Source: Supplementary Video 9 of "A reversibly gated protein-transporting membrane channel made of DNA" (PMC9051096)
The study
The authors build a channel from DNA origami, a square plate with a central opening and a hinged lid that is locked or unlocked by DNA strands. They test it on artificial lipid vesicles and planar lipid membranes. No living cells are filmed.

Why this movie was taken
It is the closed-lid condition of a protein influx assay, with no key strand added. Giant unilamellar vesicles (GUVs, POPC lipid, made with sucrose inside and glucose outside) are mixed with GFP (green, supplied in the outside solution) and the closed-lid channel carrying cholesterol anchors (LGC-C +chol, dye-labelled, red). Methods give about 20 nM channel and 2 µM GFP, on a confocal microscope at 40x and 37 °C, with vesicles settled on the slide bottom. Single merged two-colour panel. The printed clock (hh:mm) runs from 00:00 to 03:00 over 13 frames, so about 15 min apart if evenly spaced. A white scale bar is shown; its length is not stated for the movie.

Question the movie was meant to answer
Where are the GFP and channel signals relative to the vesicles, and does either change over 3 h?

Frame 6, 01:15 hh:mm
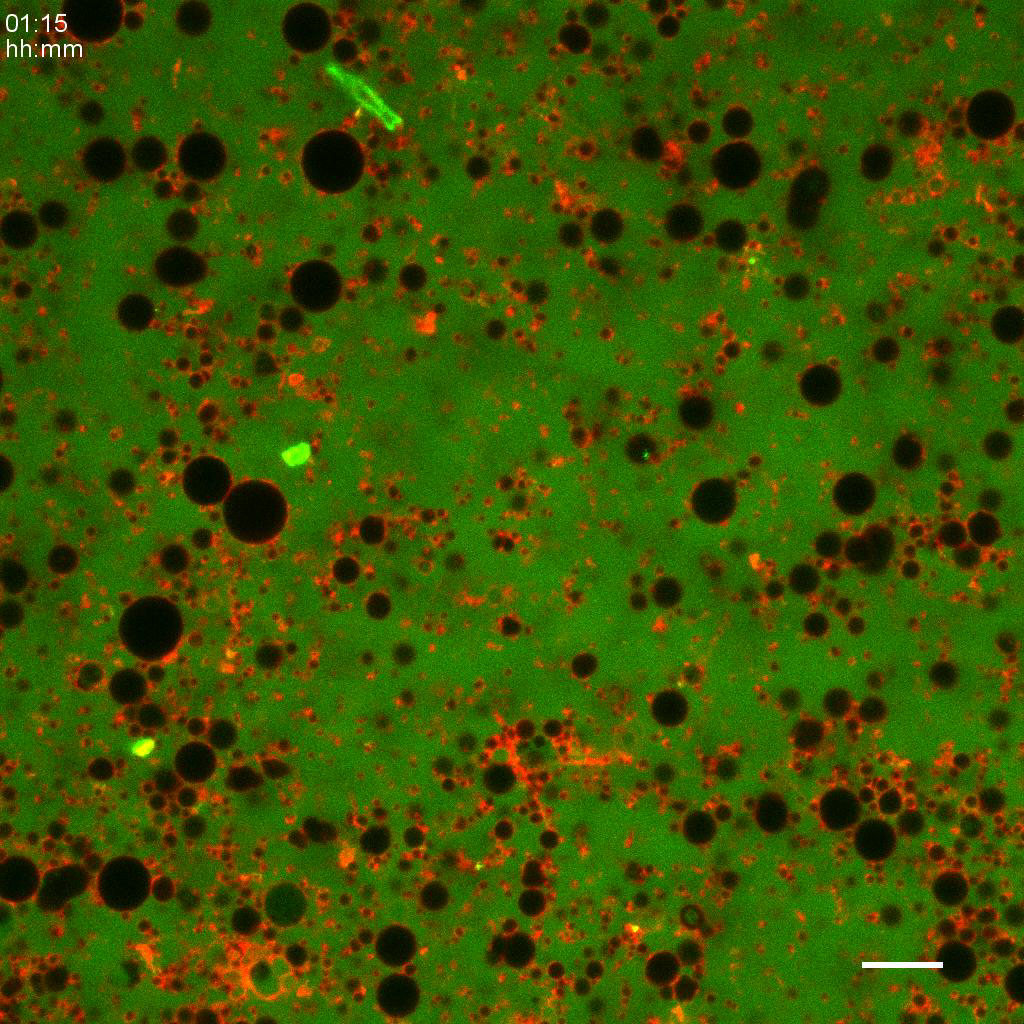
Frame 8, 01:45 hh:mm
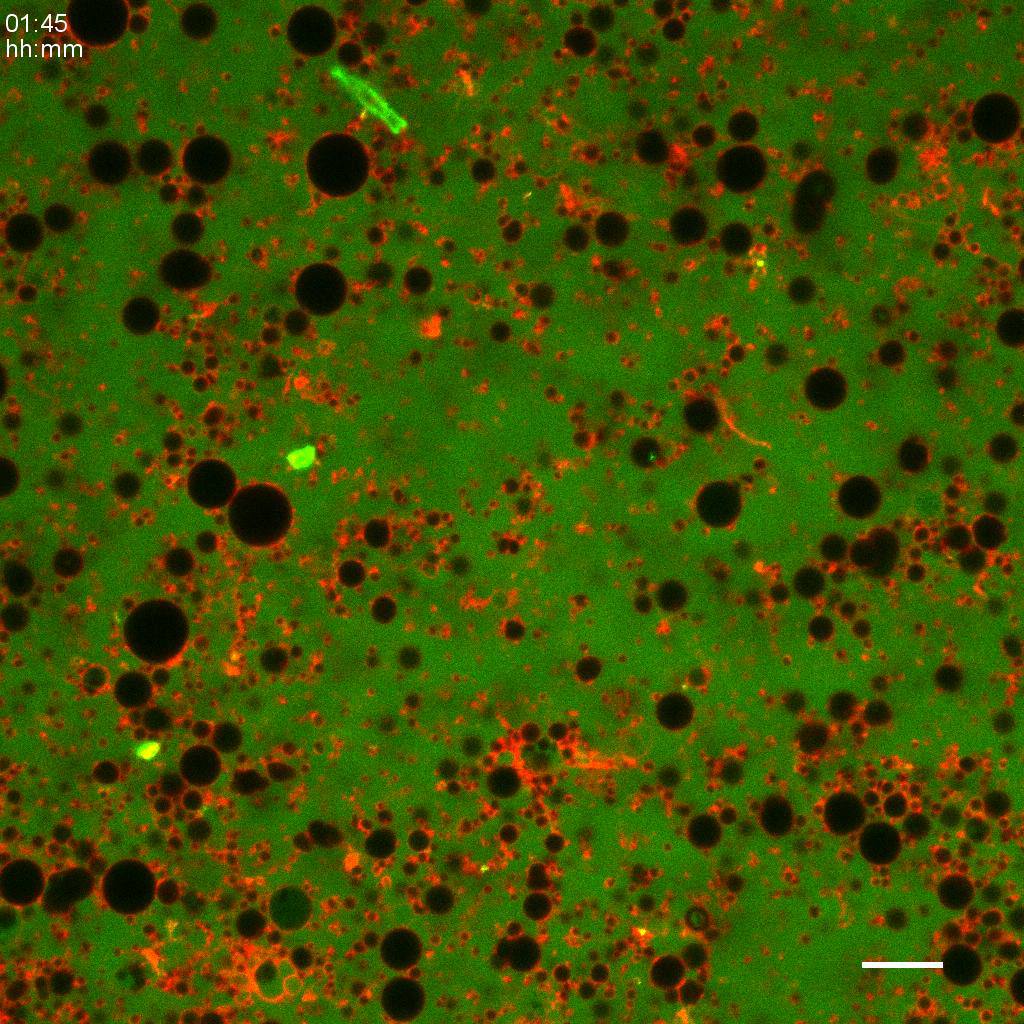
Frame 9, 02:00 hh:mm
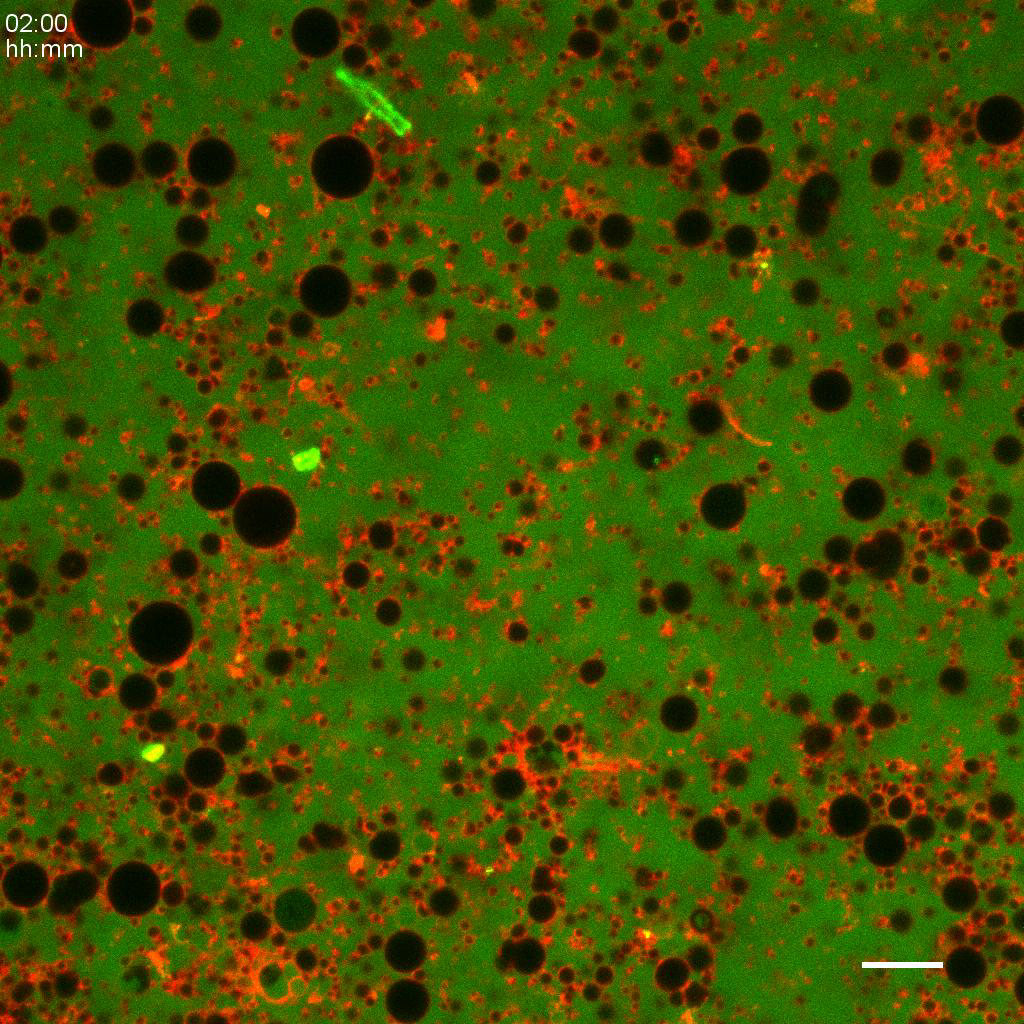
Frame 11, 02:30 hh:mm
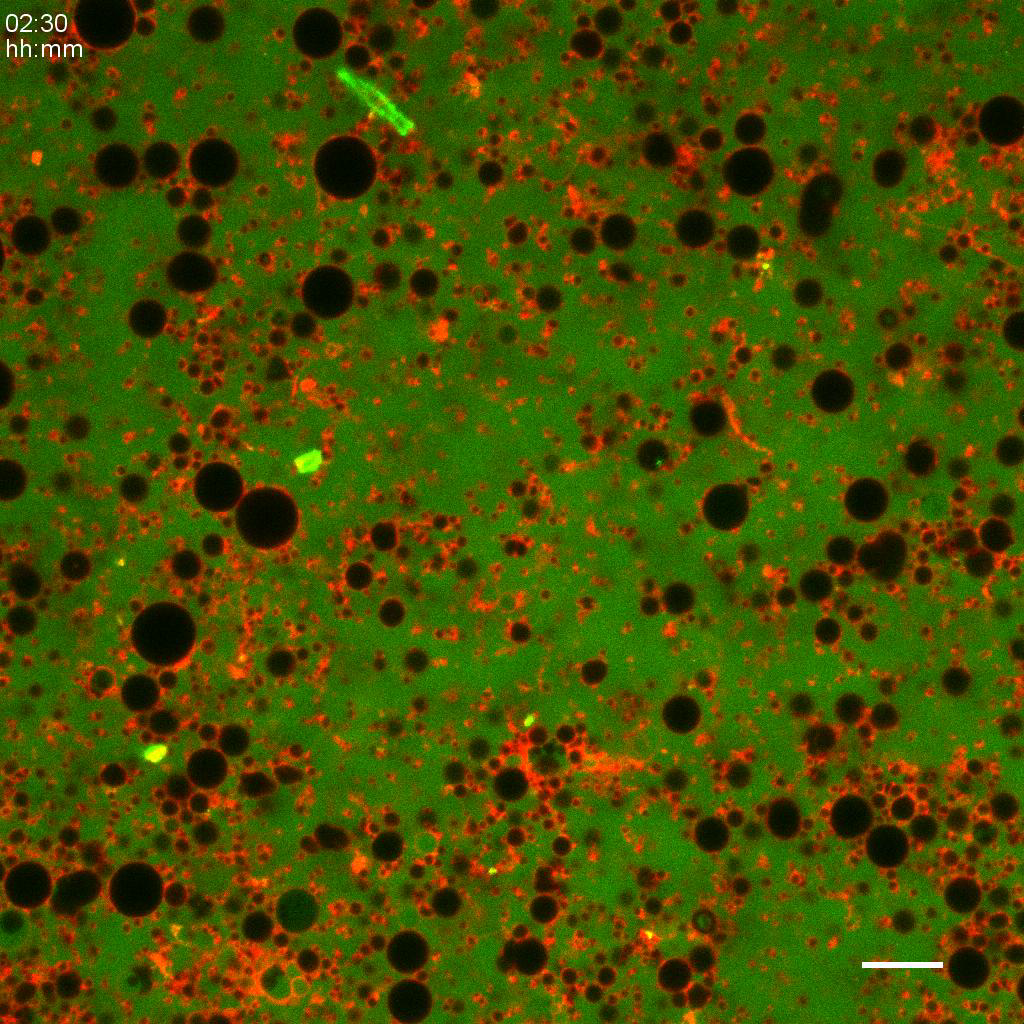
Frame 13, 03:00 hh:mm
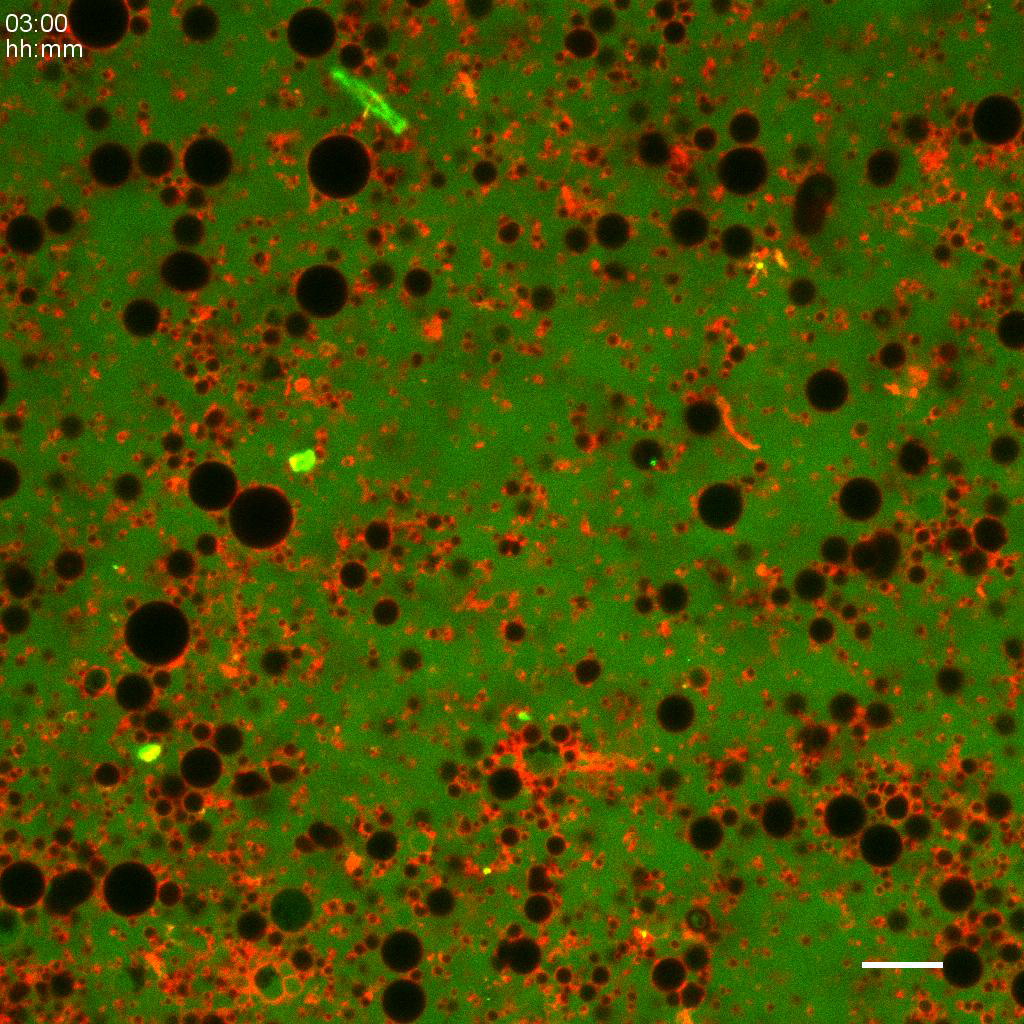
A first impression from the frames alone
One small vesicle fills with GFP within one interval, under a closed lid, and keeps its channel-bearing rim. Seen: the lumen is dark at 01:45, matches outside GFP at 02:00 and stays so to 03:00; a thin channel rim remains in place and neighbours stay dark. Established: intact POPC should exclude GFP on this timescale. Inference: either a lasting membrane defect or a rare leaky, unlidded or misfolded channel. A small lumen can equilibrate through very few openings, so this could report the failure rate of the lid itself. The retained rim argues against rupture.

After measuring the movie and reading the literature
One vesicle fills despite the closed lid
With the DNA channel's lid locked, 1 of 79 tracked vesicles still filled with green protein while its outline stayed in place; the paper plots about zero filling here, but a single event cannot tell a failed lid from an ordinary membrane defect.

A DNA channel with a locked lid should keep GFP out of a lipid vesicle. The tests that would name a cause for this exception are missing: there is no second closed-lid GFP field with the same channel, no GFP test of a membrane-anchored plate without a pore, and no z-stack. What follows is one event in one movie.

In this closed-lid movie, 1 of 79 tracked vesicles fills. Its interior is dark until 01:45, about matches the outside at 02:00, is slightly brighter at 02:15 and stays so to 03:00. About 80% of the rise is there at 02:00, so 'one interval' is a little too strong. The vesicle keeps its place, and its channel-coated ring keeps its size and brightness within the error of the fit. Other vesicles change by less than 0.04 of background while this one changes by 0.65. The filling is real. A second vesicle jumps to about half and stays there, below the paper's rule.

With an open lid 24 of 133 fill, with no lid 18 of 91, mostly by the same lag, step and plateau. Without cholesterol 0 of 27 fill, and in the closed-lid dye movie 0 of 59. The lid clearly reduces filling, although among small vesicles alone the contrast is weaker: 1 of 51 against 14 of 101 (p 0.02) and 5 of 36 (p 0.08).

The cause is untested. One unlidded or misfolded channel would be enough: the paper estimates seconds for dye to fill a 6 µm vesicle through one pore, and the trace resembles its lidless GFP traces. An ordinary defect fits as well. The paper counts 3.5% dye-filled vesicles with a channel that cannot bind membrane, though none of 124 with GFP; 1 of 79 differs from neither. The filled vesicle carries much channel, which fits both causes, while the half-filled one carries little. A kept rim argues against permanent rupture, not against a brief tear. A lid failure rate cannot be read from this.

The paper does not mention the event. The text says the closed lid blocked protein flux, and Fig. 5c plots about zero of 125. By its rule this vesicle would count, so it was probably outside the counted set; the Source Data were not available. Sudden filling of intact vesicles is known for DNA pores, and earlier groups set aside leaky bilayers or ran no-pore controls for this reason. What is left is a true, small exception to a plotted zero, and statistically 1 of 79 does not contradict 0 of 125.

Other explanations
1. Focus loss or replacement by another vesicle, about 3%. Against: position, ring and neighbours kept, five stable frames. No z-stack, so not strictly excluded.
2. Scaling, bleaching or background change, <1%. Against: 75 other vesicles unchanged.
3. Rupture and re-formation, or fusion with a loaded vesicle, about 2%. Against: radius unchanged within fit error; no missing partner seen in the crops. The first reader's 'retained rim argues against rupture' holds for permanent rupture only; a brief tear that reseals would look the same.
4. Membrane defect (55%) against failed lid or channel (40%): not separable here. 'Could report the failure rate of the lid itself' is not supported by 1 of 79 without a channel-independent rate from the same batch.

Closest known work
Nearest opened: PMC6906287 (passages): 9 nm DNA pore; 36 rapid single-frame (10 min) GUV filling events with intact membranes counted as pore events, slow multiframe filling set aside as leaky bilayer. Same step with intact membrane; unplugged pore and small dye there. What is left as new: one such event with GFP under a lid reported as fully closed.
PMC9051096 (source, opened): same signature through lidless channels; closed lid reported as zero.
PMC5036142 (passages): DNA T pore, sudden dye influx after about 1 h; no-pore controls run to rule out bursting or spontaneous membrane pores. Same signature and same rival; no lid.
PMC4197780 (abstract only): leakage through transient pores in osmotically stressed giant vesicles. Possible defect route; no DNA.
PMC7894144 (abstract only): small DNA gate with lid strand; not read.

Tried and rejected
- Focus, drift, replacement and scaling artefacts: tested and rejected.
- Vesicle 3 in a check looked part-filled but was a tracking offset; vesicle 22 was lost.
- 57 tinier vesicles (9-13 px) gave 7 changes; viewed afterwards, they are vesicles that moved off or disappeared between frames 2 and 3 or went out of focus, with no persisting rim around a filled lumen that I could see. Not counted, and filling cannot be scored at that size.
- One no-cholesterol vesicle crossed 0.25 (0.40 to 0.71) but had merely shifted and deformed against a dark clump. The open and no-lid counts were not checked one by one by eye.
- Idea that channel clumps caused the filling: the filled vesicle is at the 97th percentile for nearby channel signal but the part-filled one at the 5th; not supported as a common cause.
- My influx rates in the open and no-lid movies (18%, 20%) are lower than the paper's 50-65%, because I count all round vesicles above 13 px from frame 2; the comparison is internal only.

